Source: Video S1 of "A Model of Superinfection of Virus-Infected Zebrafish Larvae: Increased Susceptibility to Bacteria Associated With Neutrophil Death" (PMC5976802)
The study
The authors infect zebrafish larvae sequentially with sublethal doses of Sindbis virus (SINV) and the bacterium Shigella flexneri, and use live imaging to ask whether one infection alters the response to the other.

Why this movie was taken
To compare neutrophil behaviour at a local bacterial injection site with and without earlier viral infection. Both panels show live, anaesthetised mpx:GFP larvae, whose neutrophils are bright green, injected under the skin of the trunk with Shigella-DsRed (red) at 96 hours post fertilization (hpf). Left: Shigella only. Right: larva also injected in the bloodstream with SINV-GFP at 72 hpf; virus-infected cells, including trunk muscle fibres, are a dimmer, diffuse green. The two larvae were filmed in the same confocal session; frames are maximum intensity projections. Clock 0 is about 30 min after bacterial injection; it runs to 2 h 33 min. The caption says one frame every 2 min, but 103 frames over that time suggest about 1.5 min. Scale bar 50 µm.

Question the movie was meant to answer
How do neutrophils behave around the injected bacteria over time, and does this differ between the larva with and the larva without prior viral infection?

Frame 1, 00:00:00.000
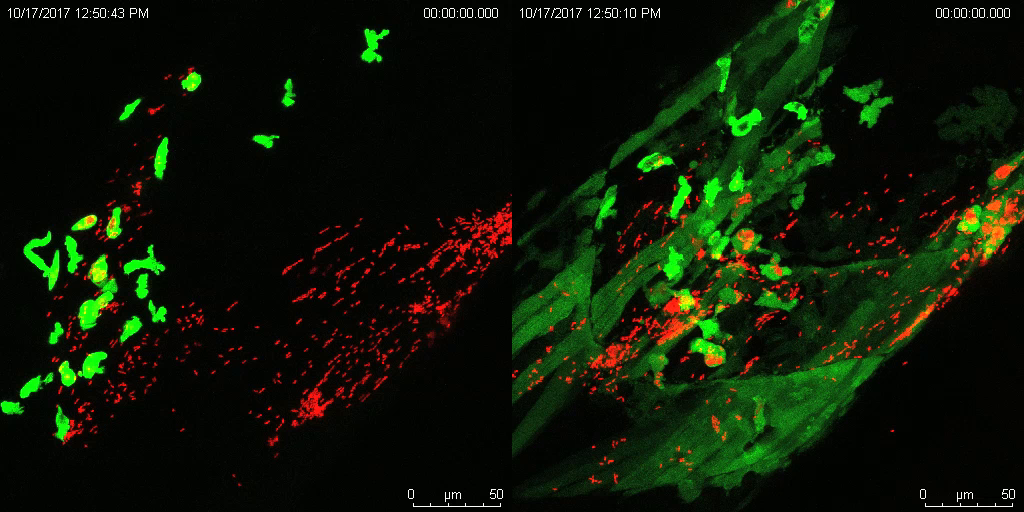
Two larvae face the same challenge: Shigella placed under the trunk skin, with innate immunity as the only cellular defence, since adaptive immunity is not yet functional at this age. Neutrophils normally leave the blood and haematopoietic tissue, crawl up gradients of damage signals, chemokines and bacterial products, then engulf microbes and kill them with oxidants and granule proteins. Shigella is non-motile in tissue fluid, so clearance depends largely on phagocytes reaching it. The experiment asks whether a day of Sindbis infection, known to induce type I interferon in zebrafish, changes that response.

About 30 minutes after injection, recruitment and uptake are already under way. In the Shigella-only larva, some twenty mpx:GFP neutrophils, many elongated or lobed as crawling cells are, crowd one flank of the deposit. Several overlap DsRed and have probably engulfed bacteria, although a projection can stack separate objects. The dense bacterial band on the opposite side has almost no neutrophils; the bacterial rows there probably follow spaces along muscle.

In the co-infected larva, SINV-GFP marks long muscle fibres, confirming established infection. Bright neutrophils lie among the bacteria, and some rounded cells are heavily DsRed-loaded. Virus-derived GFP makes neutrophil counts less certain here, and one time point cannot show a difference in behaviour.

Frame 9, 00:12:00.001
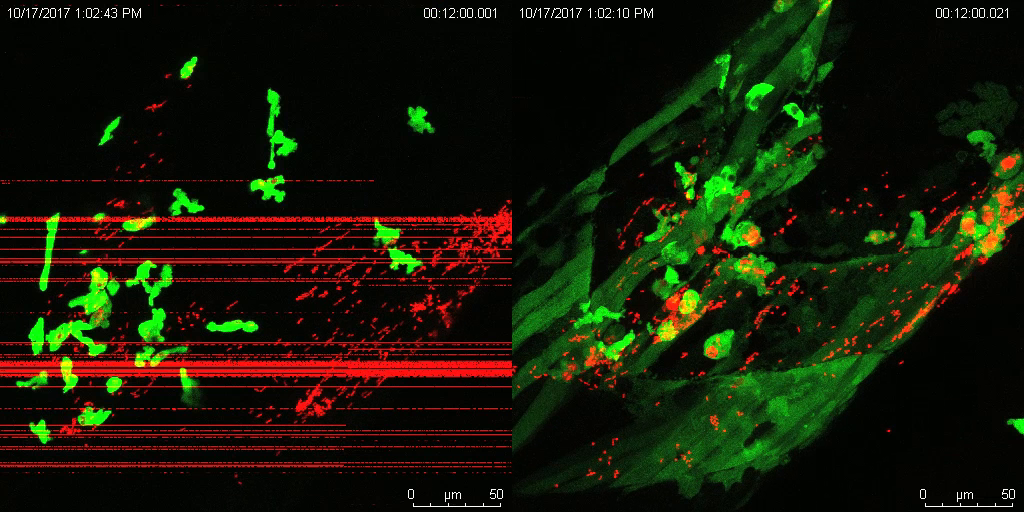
In the Shigella-only larva, neutrophils are actively crawling and starting to spread beyond the flank they first occupied. They change outline within minutes, extending lobes and long bodies as actin-driven protrusion and rear contraction would produce. From the tissue above the deposit, cells move roughly 10 µm/min to reach the edge of the dense bacterial band, which had almost none; another has crossed into the gap from the flank. Attractants from bacteria or already-engaged neutrophils probably guide them. At the band's lower end, a loose bacterial pile shrinks from about 140 to 75 µm² by 9 min with no GFP cell near it. Non-motile bacteria would not gather themselves, so an unlabelled phagocyte, probably a macrophage, may be collecting them; macrophages take up Shigella within 20 min elsewhere in zebrafish (PMC3764221). The streaks across this panel are detector noise, so DsRed there cannot be used to judge bacterial load.

In the co-infected larva, neutrophils also crawl and some approach the far band, so prior SINV has not abolished motility. Rounded, DsRed-filled cells stay comparatively still, and loose bacteria thin out around the central ones, suggesting continuing uptake. Whether all these loaded cells are neutrophils is uncertain: macrophages or SINV-GFP-positive cells could look similar.

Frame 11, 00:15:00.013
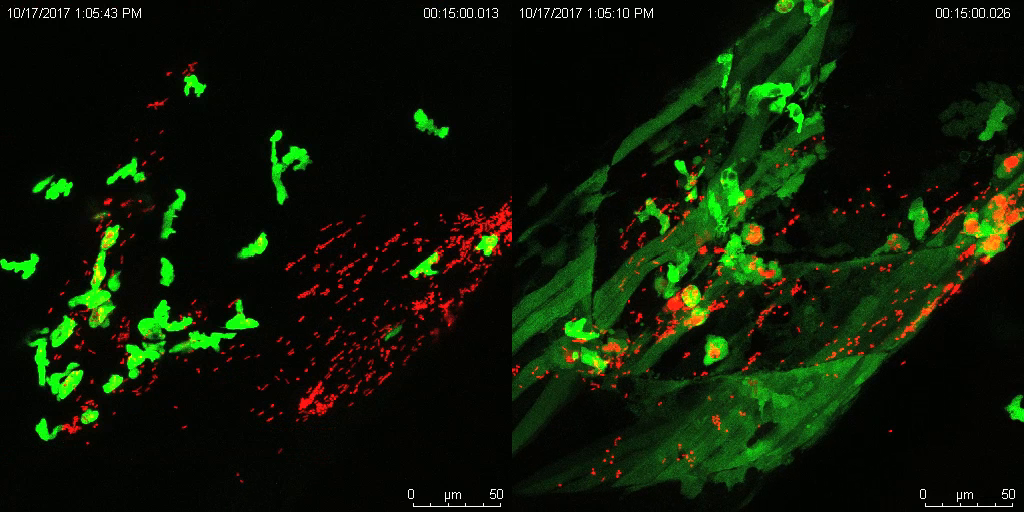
In the Shigella-only larva, neutrophils move from the edge of the dense bacterial band into it. One cell is first stretched along the band and then lies overlapping DsRed among the packed bacteria, implying about 15 µm/min if it is the same cell, fast but normal for interstitial crawling. A dimmer, probably deeper neutrophil also appears lower in the band. Cells on the original flank extend toward the gap, while others move away from it, so migration is not uniformly directed at the bacteria; competing gradients or local searching could explain this. A DsRed-overlapping cell shifts about 10 µm, suggesting that uptake does not necessarily stop crawling. With the detector streaks gone, most bacteria in the band still look free of neutrophils.

In the co-infected larva, neutrophils near infected muscle change shape and regroup, but the heavily DsRed-filled rounded cells barely move. They may be saturated, dying or not neutrophils, so this contrast does not yet establish a SINV effect.

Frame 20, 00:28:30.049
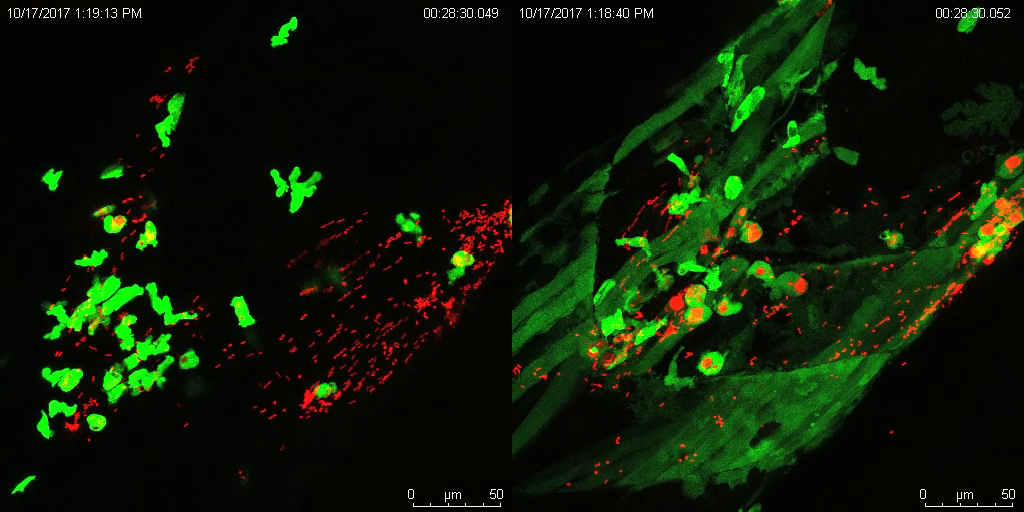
In the Shigella-only larva, the neutrophils on the original flank gather into a tight, touching cluster around a local group of bacteria, replacing their looser spread. The cells build it over several minutes while still changing shape, which resembles the early phase of swarming. At zebrafish wounds, clustering neutrophils make leukotriene B4 that draws in neighbours (PMC7372224); a similar relay is probable here but not shown.

In the far band, the dim neutrophil crawls to a dense bacterial clump within about 6 minutes, then rounds up and stays there. Near the other end, a neutrophil becomes rounder and more DsRed-filled. This shift from crawling to arrest fits phagocytosis. Another neutrophil reaches the band's edge, but most bacteria there remain unattended.

In the co-infected larva, neutrophils crowd a bacterial cluster beside infected muscle. More rounded, DsRed-loaded cells stand out centrally and loose bacteria thin around them, consistent with continuing uptake. Neutrophils therefore gather in both larvae, so no clear SINV-related recruitment defect is visible yet.

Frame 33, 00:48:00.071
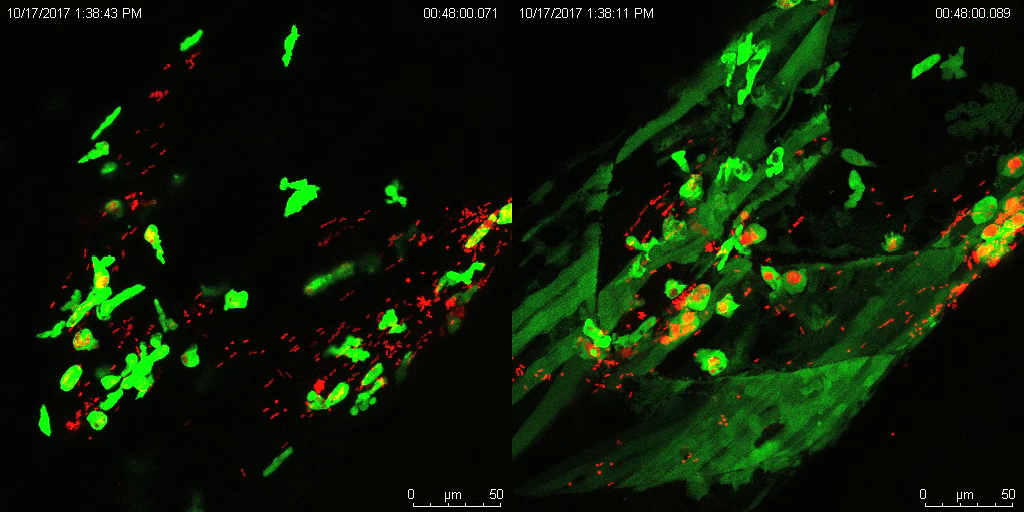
In the Shigella-only larva, the neutrophil response shifts toward the far bacterial band, where about four cells become roughly ten or more. Around the dense clump at the band's lower end, a first neutrophil is joined by another within about 6 minutes and by several more by 45 minutes, while others spread along the band. Signals released by early responders probably reinforce recruitment, but independent attraction to bacteria would look similar. While they overlap it, the clump is displaced by several micrometres and left by 48 minutes as a compact, smooth mass, about 40 µm², in which single bacteria can hardly be made out. Such packing suggests bacteria bound together or held inside an unlabelled phagocyte. The original flank cluster thins, and some of its cells stretch into the gap, so redistribution probably contributes along with arrivals from elsewhere. One DsRed-loaded neutrophil crawls about 35 µm to join flank neighbours, supporting the view that uptake need not stop migration.

In the co-infected larva, neutrophils keep changing shape and regrouping near infected muscle. No comparable wave enters the band, yet the area of bright neutrophils across the field has grown by about a third, against nearly a half without SINV. The larvae therefore differ more in where neutrophils go than in how much they accumulate, and bacterial placement also differs.

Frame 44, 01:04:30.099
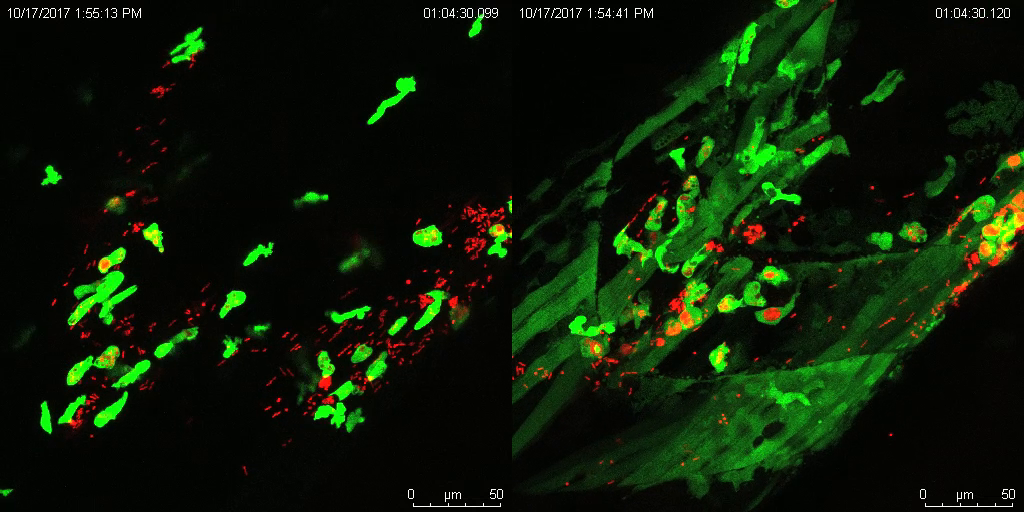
In the Shigella-only larva, the neutrophil response stays mobile and keeps redistributing. The touching flank cluster breaks up between about 54 and 62 minutes, and several neutrophils stretch into the gap. Another small group enters from outside the deposit, reaches the dense clump at the band's lower end within about 8 minutes, and joins neutrophils already there. At the band's upper end, neutrophils gather but thin out again, leaving bacteria exposed. Such transient clusters suggest local attraction that fades or is outcompeted by new signals. The clump persists despite contact; aggregation or uptake by unlabelled macrophages could explain this.

In the co-infected larva, other neutrophils still crawl, but a rounded, DsRed-loaded cell near the centre loses its GFP. The signal fades in place from about 50 minutes and is gone by 58.5, while its bacteria stay as a bare, granular clump. A gradual fade with cargo left behind suggests a failing membrane that leaks GFP, strengthening the earlier possibility that some stationary loaded cells are dying. Another neutrophil passes at 57 minutes, when most of the GFP has already faded, so departure of an overlying cell explains it less well. The cell was dimmer than most neutrophils, so it could be another cell type carrying SINV-GFP, and one event cannot show that SINV caused the loss.

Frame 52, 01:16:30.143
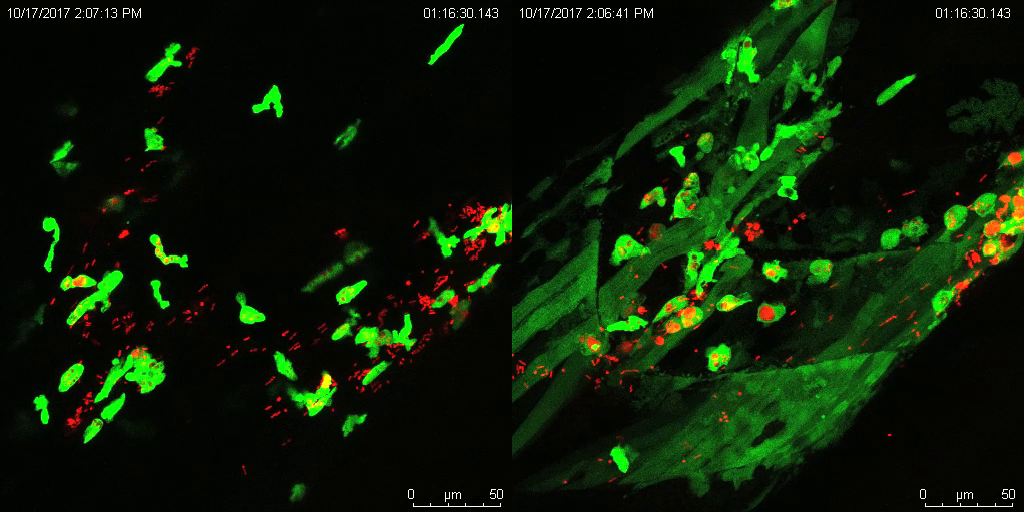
In the Shigella-only larva, neutrophils still search and regroup instead of settling into one stable swarm. Cells around the dense clump disperse until only one or two touch it, then several converge and overlap it, mostly in the last 1.5 minutes. This repeated visiting fits bacteria too tightly packed for one cell to engulf, though the overlap is not proof of uptake. Meanwhile, flank neutrophils re-form a compact cluster, so clustering is reversible there. A DsRed-loaded cell nearby keeps bending and extending, so its cytoskeleton remains active.

In the co-infected larva, a stretched neutrophil reaches the far band along the infected muscle's edge, then rounds up and stays; another leaves the central group and rounds between the two sites. Recruitment continues, and bright neutrophils now cover nearly twice their starting area. Near the centre, a round cell with diffuse DsRed and no bright GFP lies bare. It already showed the same diffuse DsRed when a neutrophil lay over it, so its exposure comes from that neutrophil leaving and is not a second lysis. It is probably an unlabelled macrophage or another dying cell whose bacteria have released their fluorescent protein.

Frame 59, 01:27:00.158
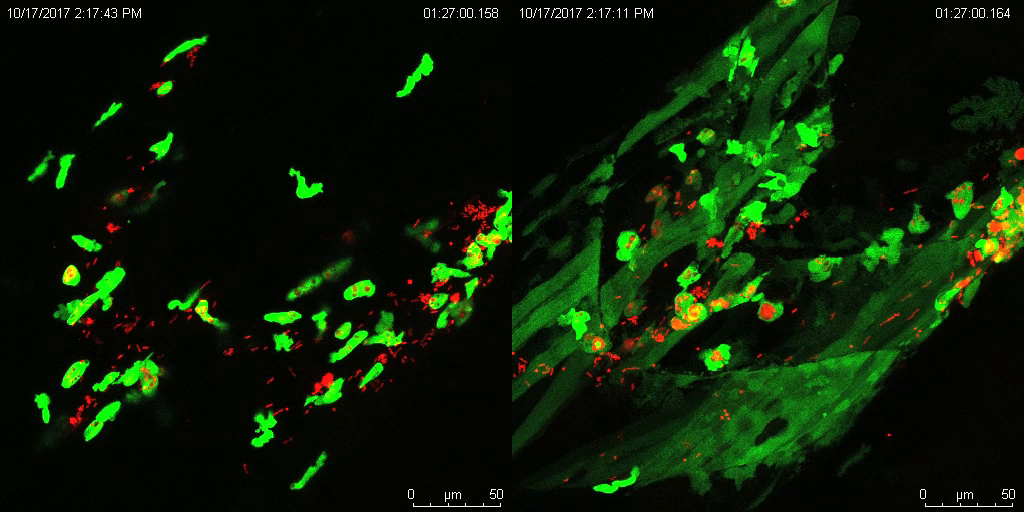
In the Shigella-only larva, neutrophils alternate between brief visits to packed bacteria and longer arrest with cargo. Cells leave the dense clump within 1.5 minutes, return by about 81-84 minutes, then largely expose it again; it barely shrinks, so contact is not clearing it efficiently. The flank cluster also loosens. Meanwhile, several smooth, elongated mid-band neutrophils stay nearly in place and show round GFP-excluding compartments, some holding DsRed. These are probably phagosomes, firmer evidence of engulfment than overlap alone. Neutrophils also re-gather at the band's upper end, reversing the earlier thinning.

In the co-infected larva, neutrophils cluster along infected muscle near the central bacteria, so they still respond collectively. Cells that had rounded up near the far band become lobed again, showing their arrest was reversible. In the upper central group, at least three neighbouring DsRed-containing cells lose most of their GFP together within about 3 minutes, from 84 to 87, and leave dim, scattered DsRed in place. A fixed GFP-bright body beside them dims only slightly, so loss of focus does not explain it. Near-simultaneous rupture suggests that one dying phagocyte releases bacteria or toxic contents that kill its neighbours, or that all had carried a similar load. It strongly supports death of loaded cells here, but does not show SINV's role.

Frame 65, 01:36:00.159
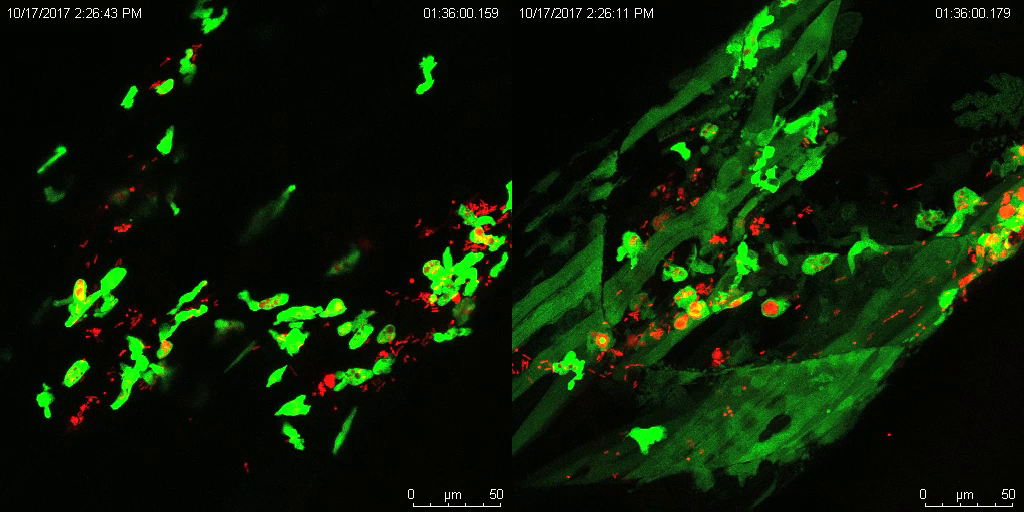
In the co-infected larva, a DsRed-loaded neutrophil below the central bacteria probably lyses. It keeps a bright GFP body until about 91.5 minutes, dims by 93 and has lost its GFP by 94.5, while its DsRed cargo stays in place. Rapid fading without an obvious departing neighbour favours membrane rupture and GFP leakage over migration, though movement out of focus remains possible. Virulent Shigella can kill phagocytes in other studies; any contribution from SINV is unproven. DsRed in the upper central group stays dim and scattered, while nearby neutrophils keep changing shape and regrouping along infected muscle.

In the Shigella-only larva, neutrophils form a compact cluster in the upper band by about 88-90 minutes, loosen it by 93, then regroup by 96, again showing reversible attraction. Several mid-band cells retain GFP around cargo-filled, probably phagosomal compartments; one shifts roughly 15 µm, so arrest with cargo is not permanent. A vacuole-rich neutrophil now abuts the dense clump, which remains largely uncleared.

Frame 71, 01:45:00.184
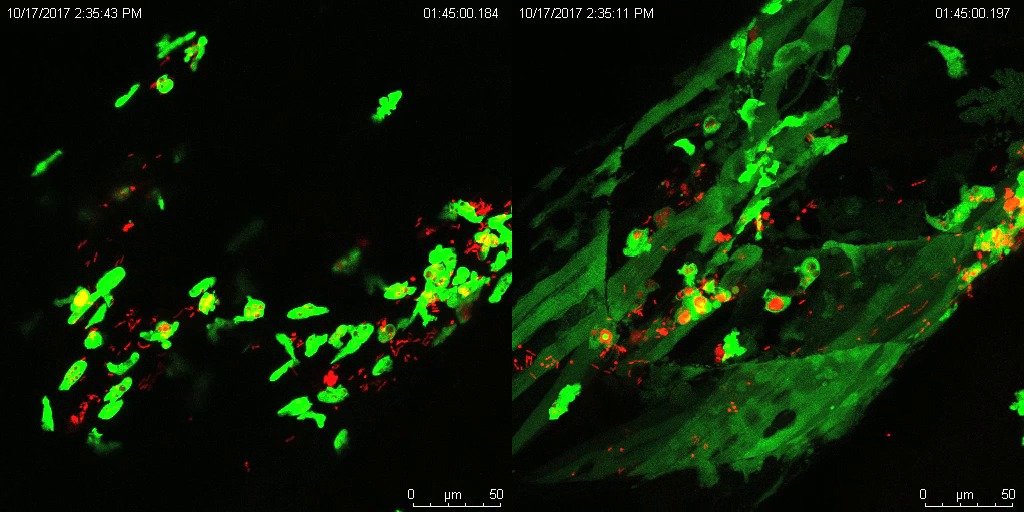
In the co-infected larva, a neutrophil finds the remains of a dead phagocyte from a distance. It crawls off the lower infected muscle and covers roughly 70 µm in about 7.5 minutes, near 9 µm/min. By 103.5 minutes it overlaps the DsRed cargo left by the loaded neutrophil that lost its GFP at 91.5-94.5 minutes, and by 105 it lies pressed beside it. Damage signals from the dead cell or bacterial products could have drawn it; in other zebrafish Shigella infections, neutrophils engulf infected cells that have died (PMC3764221). Prior SINV therefore has not prevented migration or recognition in this cell. Another neutrophil leaves the upper group and moves into tissue without visible bacteria, so traffic also runs away from the infection. The central DsRed-loaded cells stay put with no new clear GFP loss, so the suspected lysis is intermittent.

In the Shigella-only larva, the upper-band cluster loosens from about 97 minutes and rebuilds larger by 103-105, probably through renewed local chemoattractant release. A neutrophil overlaps the dense clump at 97.5 minutes but has pulled aside by 99, leaving it intact: another failed or partial uptake. In the gap, a DsRed-containing neutrophil rounds up and stays from about 99 minutes, consistent with arrest while processing cargo.

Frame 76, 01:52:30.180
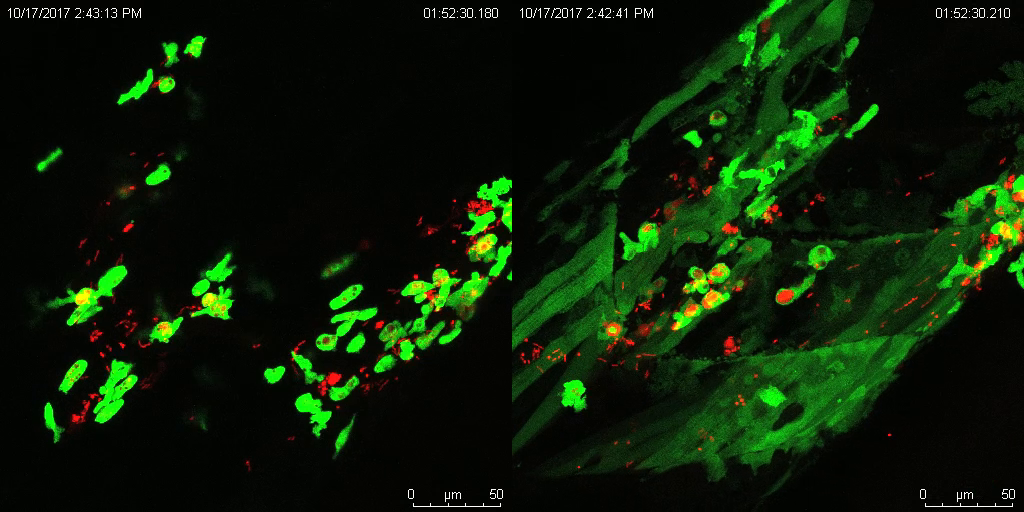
In the Shigella-only larva, long-range recruitment continues. A neutrophil outside the deposit crawls about 130 µm to loaded cells in the gap, starting near 23 µm/min and slowing to roughly 10 µm/min as it arrives. This path fits guidance by bacteria or signals from engaged neutrophils, though a projection hides depth. The DsRed-containing gap cell, which I described as arrested, stretches after 105 minutes and joins the same group, so its pause was temporary. Meanwhile the upper-band cluster loosens again. Neutrophils overlap the dense clump near 109 minutes but largely uncover it by 111, leaving it mostly intact.

In the co-infected larva, the neutrophil that reached the dead cell's bacterial remains abandons them within about 3 minutes, moving toward the central loaded group and leaving them bare. Finding this remnant therefore did not lead to scavenging, and similar failures at packed bacteria without SINV point to clump size or competing signals rather than a virus-specific defect. Central loaded cells largely remain in place without new clear GFP loss, while neighbours still crawl over infected muscle.

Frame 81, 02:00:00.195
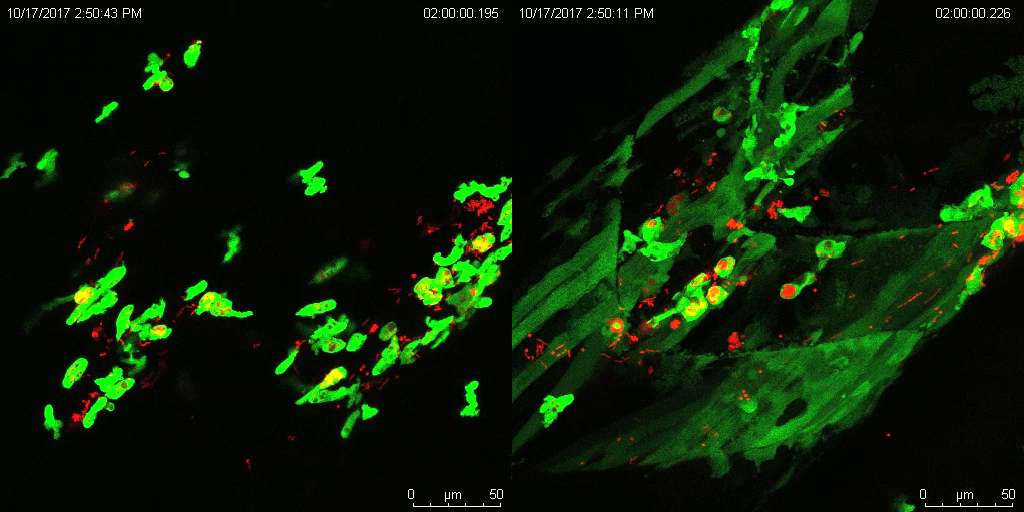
In the Shigella-only larva, neutrophils engage the dense clump at the band's lower end more forcefully, without clearly taking it up. One overlaps it from 114 to 117 minutes, much of it lies uncovered again at 118.5 with a narrow band of GFP across it, and a cell covers it once more at 120. Meanwhile the DsRed mass is drawn out into a streak along the engaged cell and then sits more compactly. Deformation along the cell suggests that actin-driven pulling works on the clump, though stacking in projection means that overlap at one moment is not proof of engulfment. Its measured area does not fall. Mid-band neutrophils also tighten around DsRed-loaded cells by 117-120 minutes, while others crawl in surrounding tissue.

In the co-infected larva, neutrophils regroup along infected muscle and around the central loaded cells, which stay put without clear new GFP loss. Near the upper muscle, one neutrophil-bright body looks strung out and beaded from about 115 minutes, which could be a cell squeezing through tissue or the start of fragmentation. The dead cell's remnant below the central group remains bare. Motility therefore persists.

